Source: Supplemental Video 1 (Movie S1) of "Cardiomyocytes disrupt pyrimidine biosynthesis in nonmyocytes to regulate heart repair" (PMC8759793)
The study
The authors use a mouse model of ischemic heart injury and cell culture to ask whether heart muscle cells influence the nonmuscle cells involved in repair. They focus on ENPP1, a membrane-bound enzyme that hydrolyzes extracellular ATP to AMP and pyrophosphate.

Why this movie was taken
To follow over time how cultured cardiac fibroblasts respond to medium conditioned by cardiomyocytes. Neonatal rat ventricular cardiomyocytes were treated and their medium was moved to fibroblasts grown separately. Left panel (Control): medium from vehicle-treated cardiomyocytes. Right panel (Treatment): medium from cardiomyocytes given recombinant ENPP1 plus ATP. Imaging is label-free quantitative phase microscopy (QPM), used to measure cell biomass and surface area; there is no fluorescent marker. Colours are a false-colour map on a blue background, with no colour key printed; brighter or warmer colours presumably mean more phase signal (biomass per area). 50 frames, about 0.5 h apart; printed clocks run from 0.2 to 24.7 h (Control) and 0.1 to 24.6 h (Treatment). Scale bars 20 µm.

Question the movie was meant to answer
Do the size, shape and biomass of the fibroblasts change over about a day, when, and do the two media differ?

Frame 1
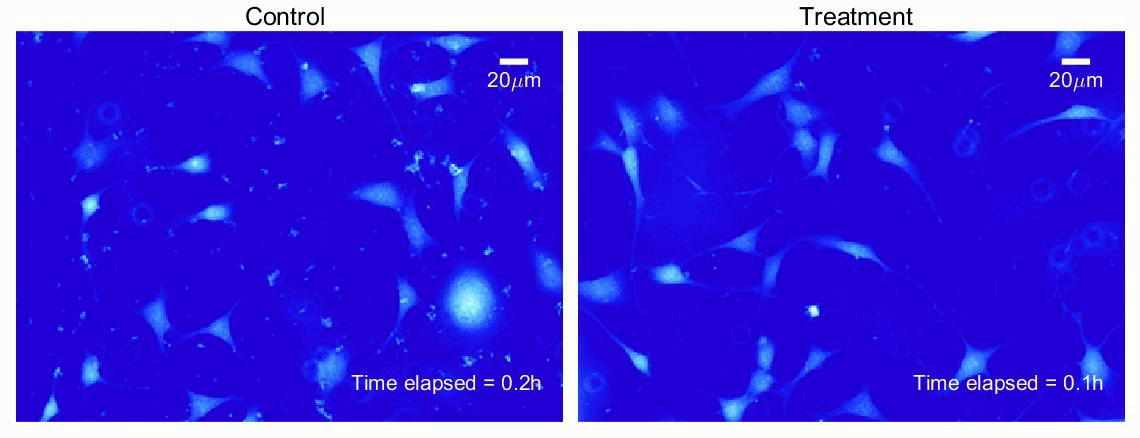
Cardiac fibroblasts build and remodel the heart's collagen matrix; after injury they normally proliferate, spread and become contractile myofibroblasts, which takes sustained protein and nucleotide synthesis. Here they receive only what cardiomyocytes released into the medium. ENPP1 cuts ATP to AMP and pyrophosphate, and cell-surface enzymes such as CD73 can convert AMP to adenosine, which cardiomyocytes can take up and metabolise. The experiment therefore asks whether cardiomyocytes processing these products release something that alters fibroblast growth, although leftover ENPP1, ATP or AMP in the transferred medium could also act directly. Because phase delay scales with dry mass, the unlabelled cells report both biomass and spread area.

At this start, fibroblasts in both media are sparse, with spindle or stellate bodies where mass is concentrated around the nucleus, and long thin processes that sometimes reach neighbours. They are attached and polarised, with ample free substrate, and there is no obvious difference in typical cell size between conditions. One control cell is round, dense and over 30 µm across: probably rounded for division or poorly attached, which one frame cannot settle. Control also carries more small clumps, probably cell debris, which could add to measured mass if included. This is the baseline, before any visible response.

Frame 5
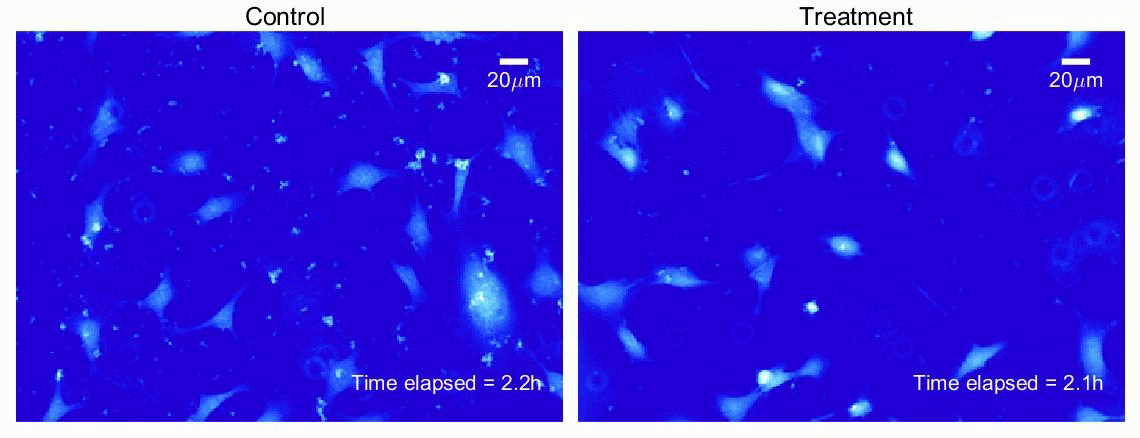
Fibroblasts in the ENPP1/ATP-conditioned medium are pulling in their processes and hauling neighbours together, while most control fibroblasts stay spread and polarised. In the treated culture, spindle cells shorten from about 0.6 h, and several become compact and dense by 1.6 h; the long bridges between neighbours thin, shorten or disappear. Cells that began a few micrometres to tens of micrometres apart now touch: four in the upper group form one continuous body by 2.1 h, two in the centre overlap, and a ball and its lower neighbours join. Contraction along shared processes would explain this. Higher phase over a smaller footprint most simply means the same mass piled thicker, not biomass gain. Several cells retract within the same hour, often with irregular outlines, so synchronous mitotic rounding is unlikely. Weakened adhesion with actomyosin pulling inward is more probable, but phase cannot show whether a cardiomyocyte product, residual nucleotide or general stress triggers it. It is not uniformly terminal: one compacted cell lengthens again against its neighbours by 2.1 h.

The large round control cell elongates within an hour without dividing, which argues against my earlier suggestion of mitotic rounding. Clumps now sit over some control cells, so local brightening there is not reliable growth.

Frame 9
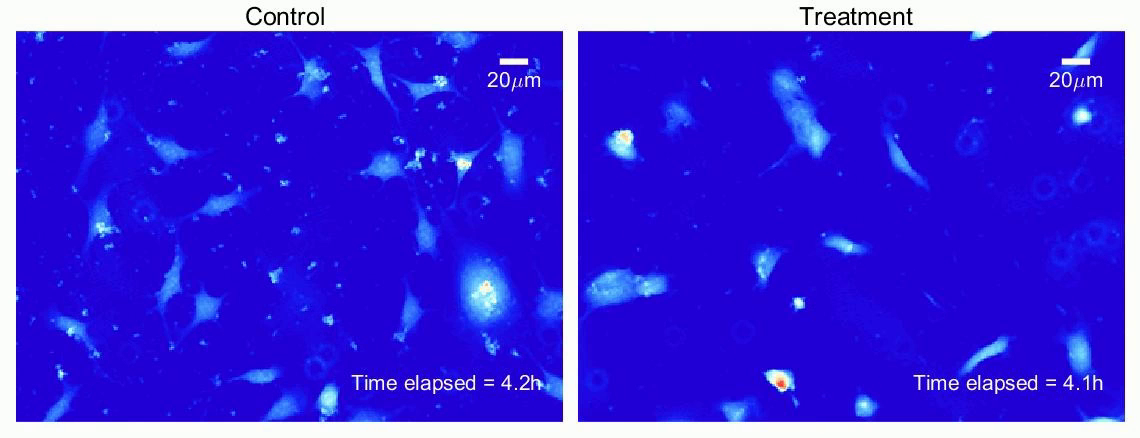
Fibroblasts in the ENPP1/ATP-conditioned medium are no longer contracting together: some regain a spindle shape while others compact singly or in groups. One compact cell lengthens into a slender spindle by 4.1 h, so its adhesion and cytoskeleton still work, which supports a partly reversible contraction. Another is very dense from 2.6 to 3.6 h, then loses peak phase by 4.1 h without visible daughters and with little loss of summed signal, so it is probably flattening. Two more dense bodies appear by 4.1 h, and neither is clearly a single cell: the lower one forms as a ball and its neighbours merge into one ovoid, and the upper-left one lies in a cluster of several cells. At the left edge, three cells also slide together into one broad mass, although fusion cannot be inferred. Mitotic entry, detachment or early death remain possible for the dense bodies; no division or clear blebbing is seen.

Control fibroblasts mostly stay spread, shifting position and exchanging processes, though one near the lower edge contracts by 3.7 h. The largest gathers clumps from its edge to its centre over about 1.5 h, probably on rearward-flowing cortical actin, which carries surface-bound beads in other fibroblasts [PMC5299216]; engulfment is possible but unresolved. Its rising central phase is therefore at least partly collected debris, not proof of synthesis.

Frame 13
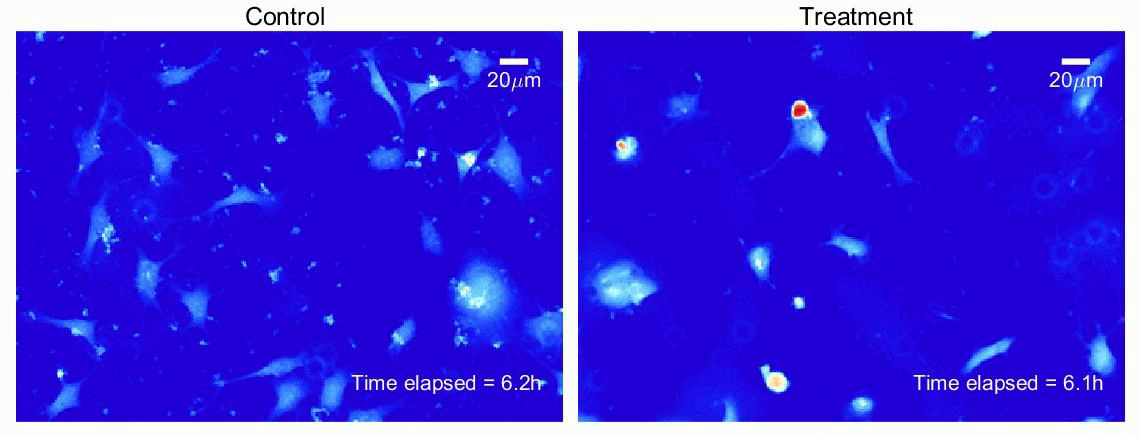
Condensation in the ENPP1/ATP-conditioned medium is now abrupt and cell by cell. In the closely apposed upper group, one part collapses between 5.1 and 5.6 h and by 6.1 h is a dense ball about 13 µm wide, while the rest stays spread with its tail intact. These neighbours had therefore probably not fused, and the trigger depends on each cell's state, not just the shared medium. Mitotic entry or apoptotic shrinkage could explain it, and only its fate will tell. The dense body below, made of several merged neighbours, stays compact from 4.1 to 6.1 h without visible daughters, and the upper-left cluster shrinks; neither behaves like a single cell in mitosis. Other treated spindles stay attached.

Most control fibroblasts remain polarised. A lower-edge cell that had contracted by 3.7 h spreads again by 5.7 h, so reversible contraction is not unique to treatment. Two cells beside the largest fibroblast seem to shrink at 6.2 h, but they lose roughly 30-40% of their summed phase with their footprint in half an hour; true retraction would conserve mass, so uneven background is the likelier cause. The largest carries its clumps from centre to edge as its body shifts, which weakens my rearward-flow explanation and supports surface-bound debris, though uptake is not excluded.

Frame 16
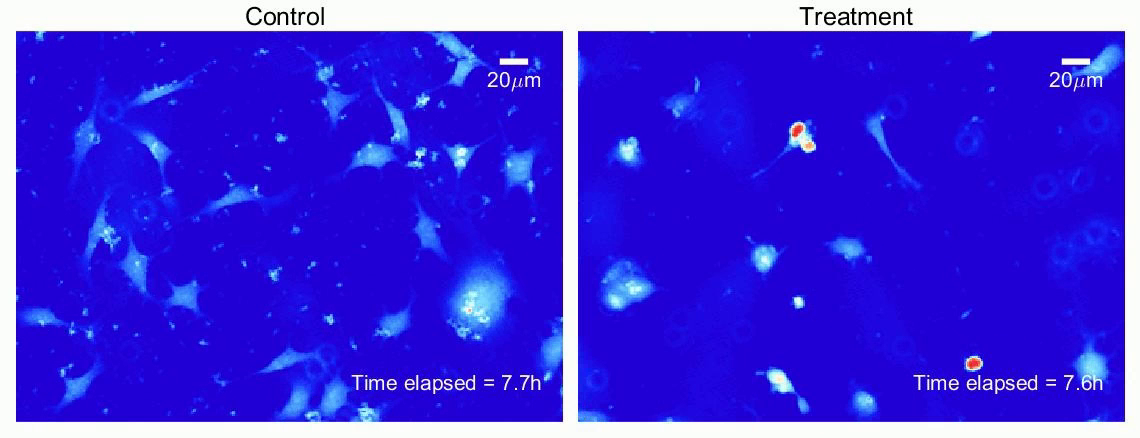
The first sudden loss of cell contents appears in the ENPP1/ATP-conditioned medium, while condensation spreads to other cells. In the upper group, the dense ball loses most of its phase between 6.1 and 6.6 h, leaving a pale knobbly cap; the whole group's summed phase falls by about a quarter and does not return, whereas a neighbouring spindle's is steady. Death with membrane failure therefore fits better than flattening. A second part of the group condenses by 7.1 h, and by 7.6 h two dense bodies sit on the remaining tail beside pale material. A spindle still attached at 7.1 h collapses to a ball by 7.6 h, keeping its mass, while another stays long and slender. Contraction is still reversible in places: the merged lower body softens from 6.6 h and stretches out with a tail by 7.6 h, so at least one cell in it is alive and adherent. Such asynchrony suggests cells differ in how near they are to failing.

Control fibroblasts stay spread and motile. The cells that seemed to shrink at 6.2 h regain footprint and summed phase together by 6.7 h, confirming they had not retracted. The largest shifts its clumps and a loose cluster nears its edge, so its phase remains a poor measure of growth.

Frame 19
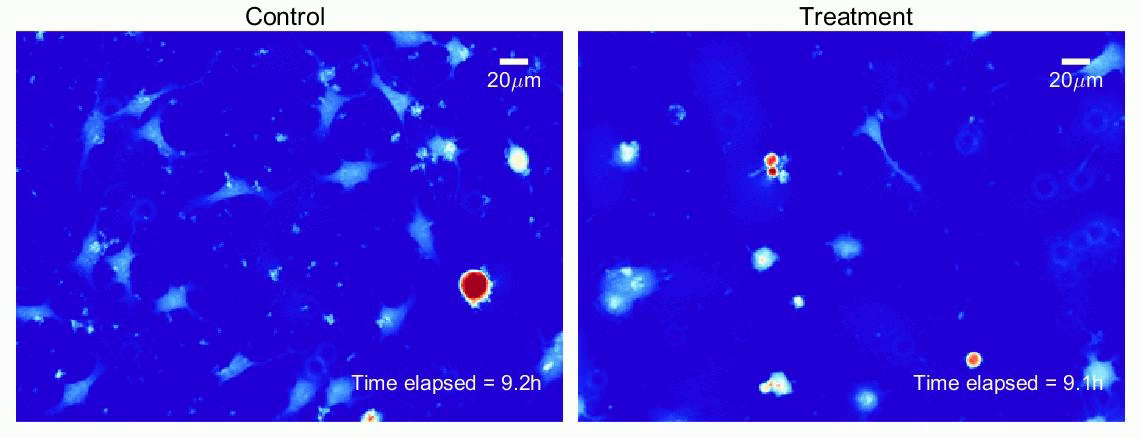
The largest control fibroblast has rounded, while in the ENPP1/ATP-conditioned medium a flat cell has condensed and died within about 1.5 h. The control cell is still broad at 8.2 h, draws in by 8.7 h and is a smooth sphere about 22 µm wide by 9.2 h. Its mass is piled up rather than newly made. Mitotic rounding, when focal adhesions are dismantled and cortical tension rises, fits this smooth outline and large volume, but only daughters would prove it. A second control cell also becomes compact at 9.2 h, while most neighbours stay polarised.

The treated cell, thin and spread near the upper-left cluster until 7.6 h, shrinks to about a third of its footprint by 8.1 h with no loss of summed phase, then between 8.6 and 9.1 h loses roughly three quarters of it, leaving a faint remnant. Condensation with mass kept, then sudden loss, is most consistent with death and leakage of contents. The two dense bodies of the upper group stay small as their tail shortens, and the isolated ball remains undivided for 1.5 h, making death likelier there too. The merged lower body re-extends tails, then contracts again, while one spindle persists, so responses remain uneven.

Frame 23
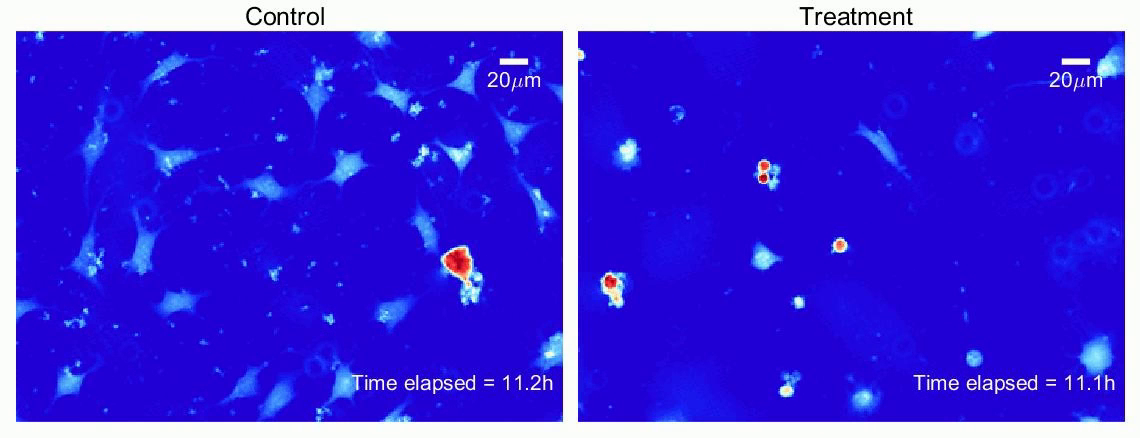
A control fibroblast has completed division, while more cells in the ENPP1/ATP-conditioned medium shrink and break up. The control cell that was compact at 9.2 h becomes two smaller cells by 9.7 h, joined by a thin bridge; both then spread and move apart, so its rounding was mitotic. The largest control cell behaves differently: it forms unequal lobes by 10.2 h, then becomes one angular dense body beside paler clumps. That weakens my mitotic reading; failed cytokinesis or injury with blebbing remains possible.

In the treated culture, the isolated ball loses more than half its summed phase within half an hour and stays as a pale remnant, consistent with membrane failure and loss of contents. The merged lower body shows three dense lobes at 10.1 h, two at 10.6 h and one at 11.1 h, and its summed phase falls by about half in two steps. The most likely reading is that the neighbours drawn together hours earlier die one after another, although fragmentation of fewer cells is possible. The merged left mass behaves alike: one dense body appears by 9.6 h, is gone by 10.6 h with a lasting drop in signal, and the rest collapses by 11.1 h. A middle cell condenses to about 10 µm without losing mass. No treated cell yields spreading daughters; the long spindle survives but shortens.

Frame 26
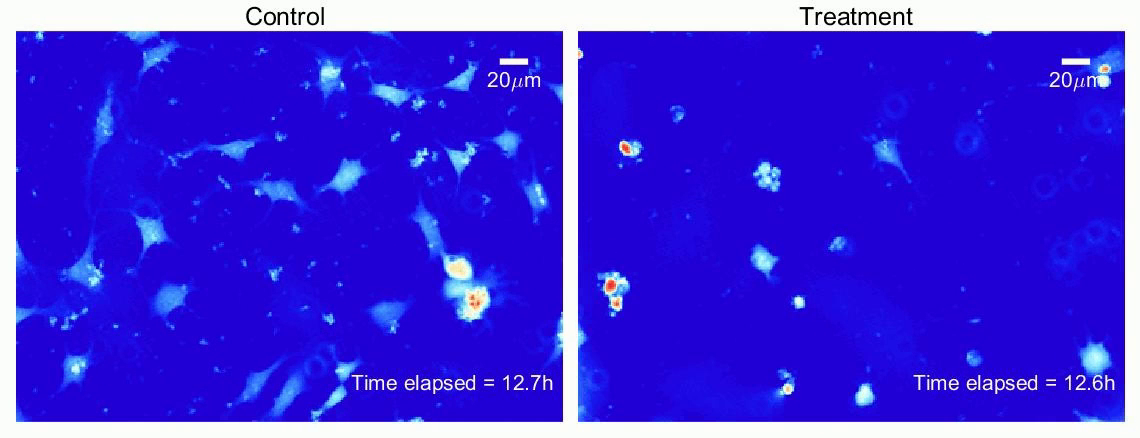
Death in the ENPP1/ATP-conditioned medium now follows a repeated sequence: a fibroblast condenses, sometimes fragments, then loses its mass. The last dense bodies of the upper group fade one after the other, leaving a pale rosette of vesicles by 12.1 h. The middle cell, condensed since 10.1 h, keeps its summed phase for about 2 h, then loses some 70% of it between 12.1 and 12.6 h and becomes a faint remnant. The upper-left cluster, already compact, nearly halves its footprint by 12.1 h and sheds small fragments, and two dense bodies appear at the upper-right edge. In other cells, condensation and blebbing followed by membrane rupture mark apoptosis, and loss of dry mass tracks membrane permeability [PMC6994697]. Apoptosis with secondary membrane failure is therefore likely, though no death marker confirms it here. The long spindle shortens but stays attached.

The largest control fibroblast separates into several lobes by 11.7 h, which lose peak phase as faint rays spread around them. Re-spreading after division, possibly abnormal, now seems likelier than I last suggested, but debris and uneven lobes leave injury open. Another control cell rounds near the lower edge by 12.2 h and by 12.7 h is two small angular cells joined by a narrow bridge, so it has divided.

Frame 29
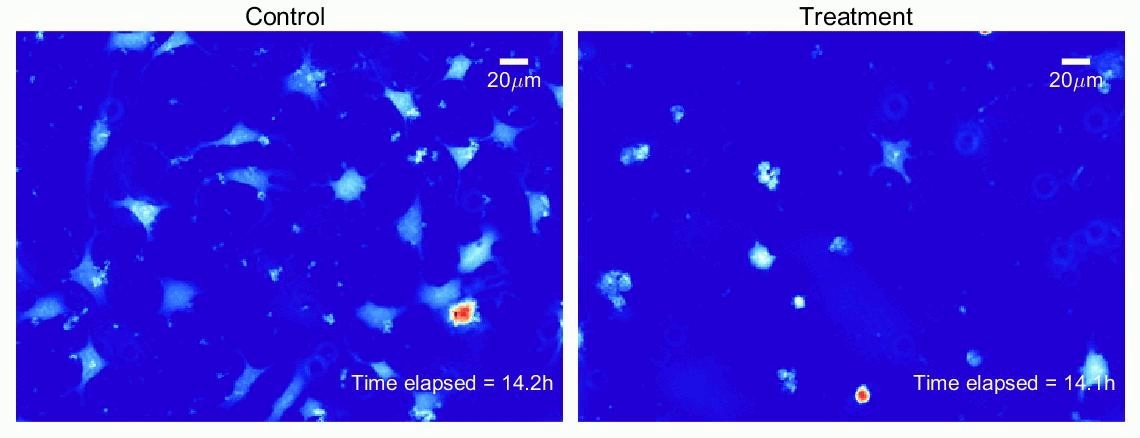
Fibroblasts in the ENPP1/ATP-conditioned medium keep dying one at a time, and the end of each death is fast. The upper-left cluster stays condensed from 12.1 to 13.6 h, then loses its peak phase and over a third of its summed phase by 14.1 h. At the left edge, two dense bodies fade one after the other, leaving a pale cluster of vesicles; the two bodies at the upper-right edge and the last dense ball of the lower group also fade by 13.6 h. Sustained condensation followed by sudden loss of mass fits apoptosis ending in membrane rupture. A cell near the lower edge, contracting since about 12.6 h, is a dense ball about 10 µm wide by 13.6 h, and the compact central body, formed from two early neighbours, draws in further. The former long spindle still moves, extending a tail and then several short processes, so death is not universal.

In control, two lobes from the largest fibroblast now spread and separate as cell-like bodies, favouring division over my injury reading. The third, clump-laden body compacts and rises in phase. It may be gathered debris, a damaged cell or an abnormal third daughter; its density is not evidence of growth. Most other control cells remain spread and motile.

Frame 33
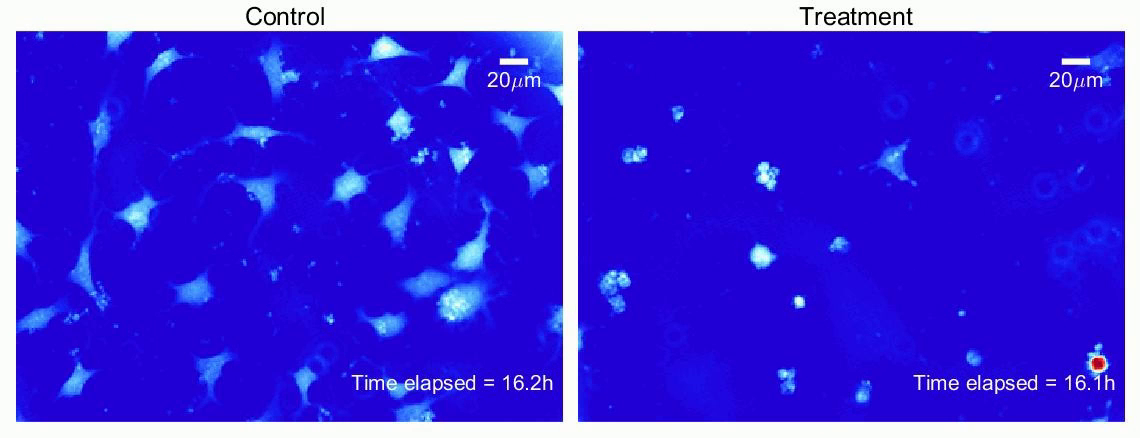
The last large cell in the ENPP1/ATP-conditioned medium is now condensing, while a control fibroblast I had doubted recovers. The treated cell at the lower right stays broad until 14.6 h, draws in by 15.1 h and is a very dense ball with small blebs by 15.6 h; it is still dense at 16.1 h, so its fate is open. The ball at the lower edge loses its peak phase between 14.1 and 14.6 h, repeating the sudden loss that probably marks membrane failure. The former spindle keeps reshaping its processes, so it is still alive and adherent.

The dense, clump-laden control body flattens steadily and spreads to roughly 30 µm, with fine processes around it. It is therefore a living cell carrying debris, possibly a third daughter, not just debris or a dying cell. Nearby, another control fibroblast contracts over loose clumps, so its added phase is not clean evidence of growth; the corner haze at 16.2 h is probably background.

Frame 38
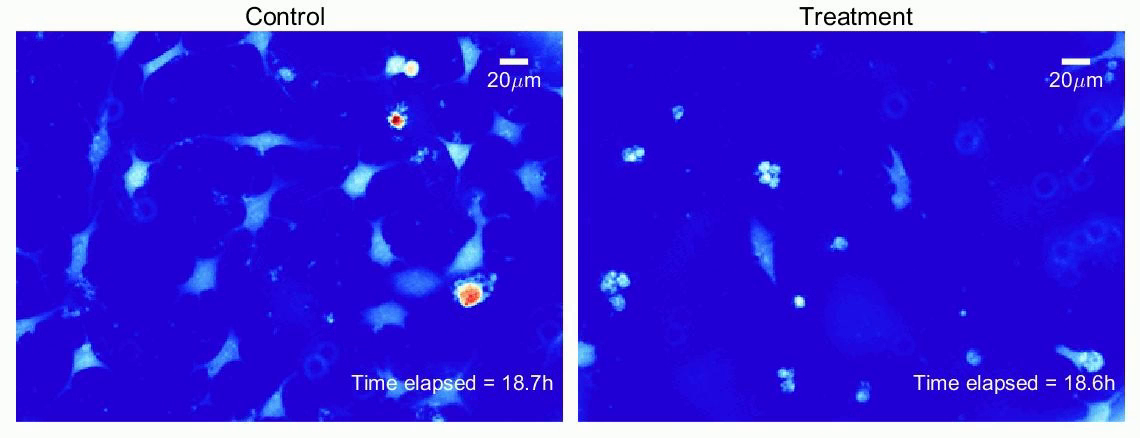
One more fibroblast dies in the ENPP1/ATP-conditioned medium while a few survivors recover. The very dense lower-right ball loses about half its summed phase between 16.6 and 17.1 h and becomes a pale, ring-textured remnant that stays in place. The second body beside it at 17.6 h comes in from the field edge, crawls across the remnant by 18.1 h and reaches beyond it as a process by 18.6 h, so it is a separate live cell, not a daughter. The condensed central body flattens between 16.1 and 16.6 h and lengthens into a spindle-like sheet, so it has restored adhesion and a working cytoskeleton. Because it formed from two neighbours drawn together in the first hours, two cells may be recovering there. The older remnants stay inert, while the former spindle keeps reshaping.

Control fibroblasts are still cycling: an upper cell rounds by 18.2 h and is two touching bodies by 18.7 h, with its summed phase almost unchanged, consistent with division. Two clump-bearing cells also round abruptly by 18.7 h; one is the clump-laden third body left by the largest fibroblast. Mitosis or injury is possible for each, and their phase surge mostly reflects mass piling up as footprint shrinks.

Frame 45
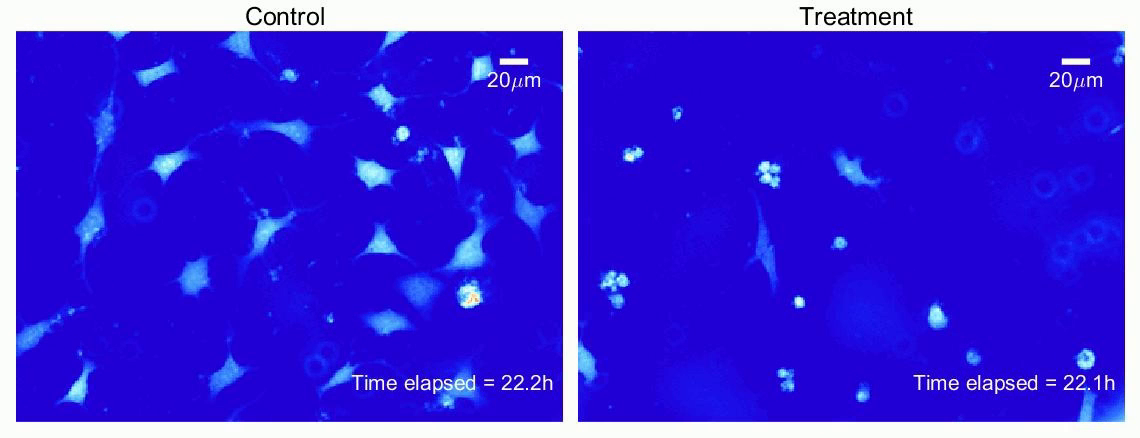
Control fibroblasts now show both proliferation and loss, while the few survivors in the ENPP1/ATP-conditioned medium stay motile without repopulating the space. The upper control pair spreads and separates by 19.7 h, confirming division. The two clump-bearing control cells seem to go the other way: both lose peak phase between 19.7 and 20.2 h, and neither yields spreading daughters. The third body from the largest fibroblast loses over a third of its summed phase and stays a small granular mass; the other ends as a pale ball about 10 µm wide. Death is likelier than mitosis for both, and for the third body it would fit a faulty division that left it too damaged to survive. A new daughter crawls over the pale ball and retracts with clumps on it, perhaps debris pickup, though engulfment is unresolved.

In the treated culture, the cell that crossed the lower-right remnant leaves it by 19.1 h as a compact body and travels roughly 75 µm by 22.1 h, by crawling or loosely attached drift. The former spindle contracts by 19.6 h, then re-spreads and migrates. The recovered central body elongates and thins, losing about a quarter of its summed phase from 18.6 to 22.1 h over a nearly constant footprint, while inert remnants barely change; its recovery of shape is not growth. A seam across it by 22.1 h suggests two overlapping cells.

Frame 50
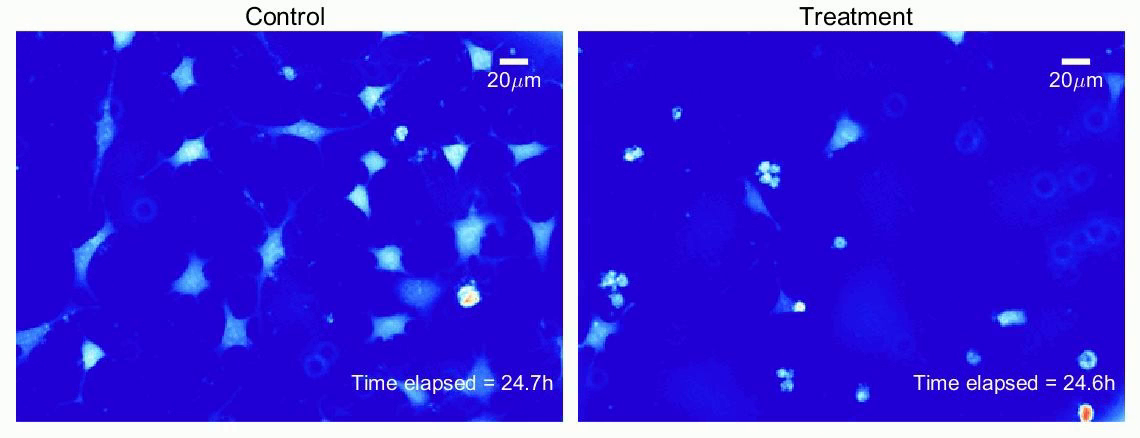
Control fibroblasts are still proliferating at the end of the day, while survivors in the ENPP1/ATP-conditioned medium crawl among remnants without visibly repopulating the field. One control cell rounds by 22.7 h, is two dense bodies on a thin bridge by 23.2 h, and re-spreads as separate angular daughters by 24.7 h. Its summed phase stays within about 6% while its footprint shrinks from roughly 420 to 260 µm² and recovers, so the surge and fall reflect mitotic thickening and flattening, not biomass gained and lost. Another control cell contracts at 23.2 h and re-extends without dividing.

The treated compact cell elongates, contracts and flattens as it moves on, which favours crawling over the drift I left open. The thin central body stretches and parts along its seam into two pale cells by 23.1 h. It did not round just before, and it formed from two neighbours drawn together in the first hours, so these are most likely those two cells separating, not tearing or ordinary mitosis. The former long spindle, farther along, remains one spread, migrating cell. A cell at the lower edge rounds and is very dense by 24.1 h; mitosis or death remains open.

Overall, the treated medium goes with early retraction, then asynchronous death. Without a death marker or nucleotide controls, the movie cannot identify the mediator.

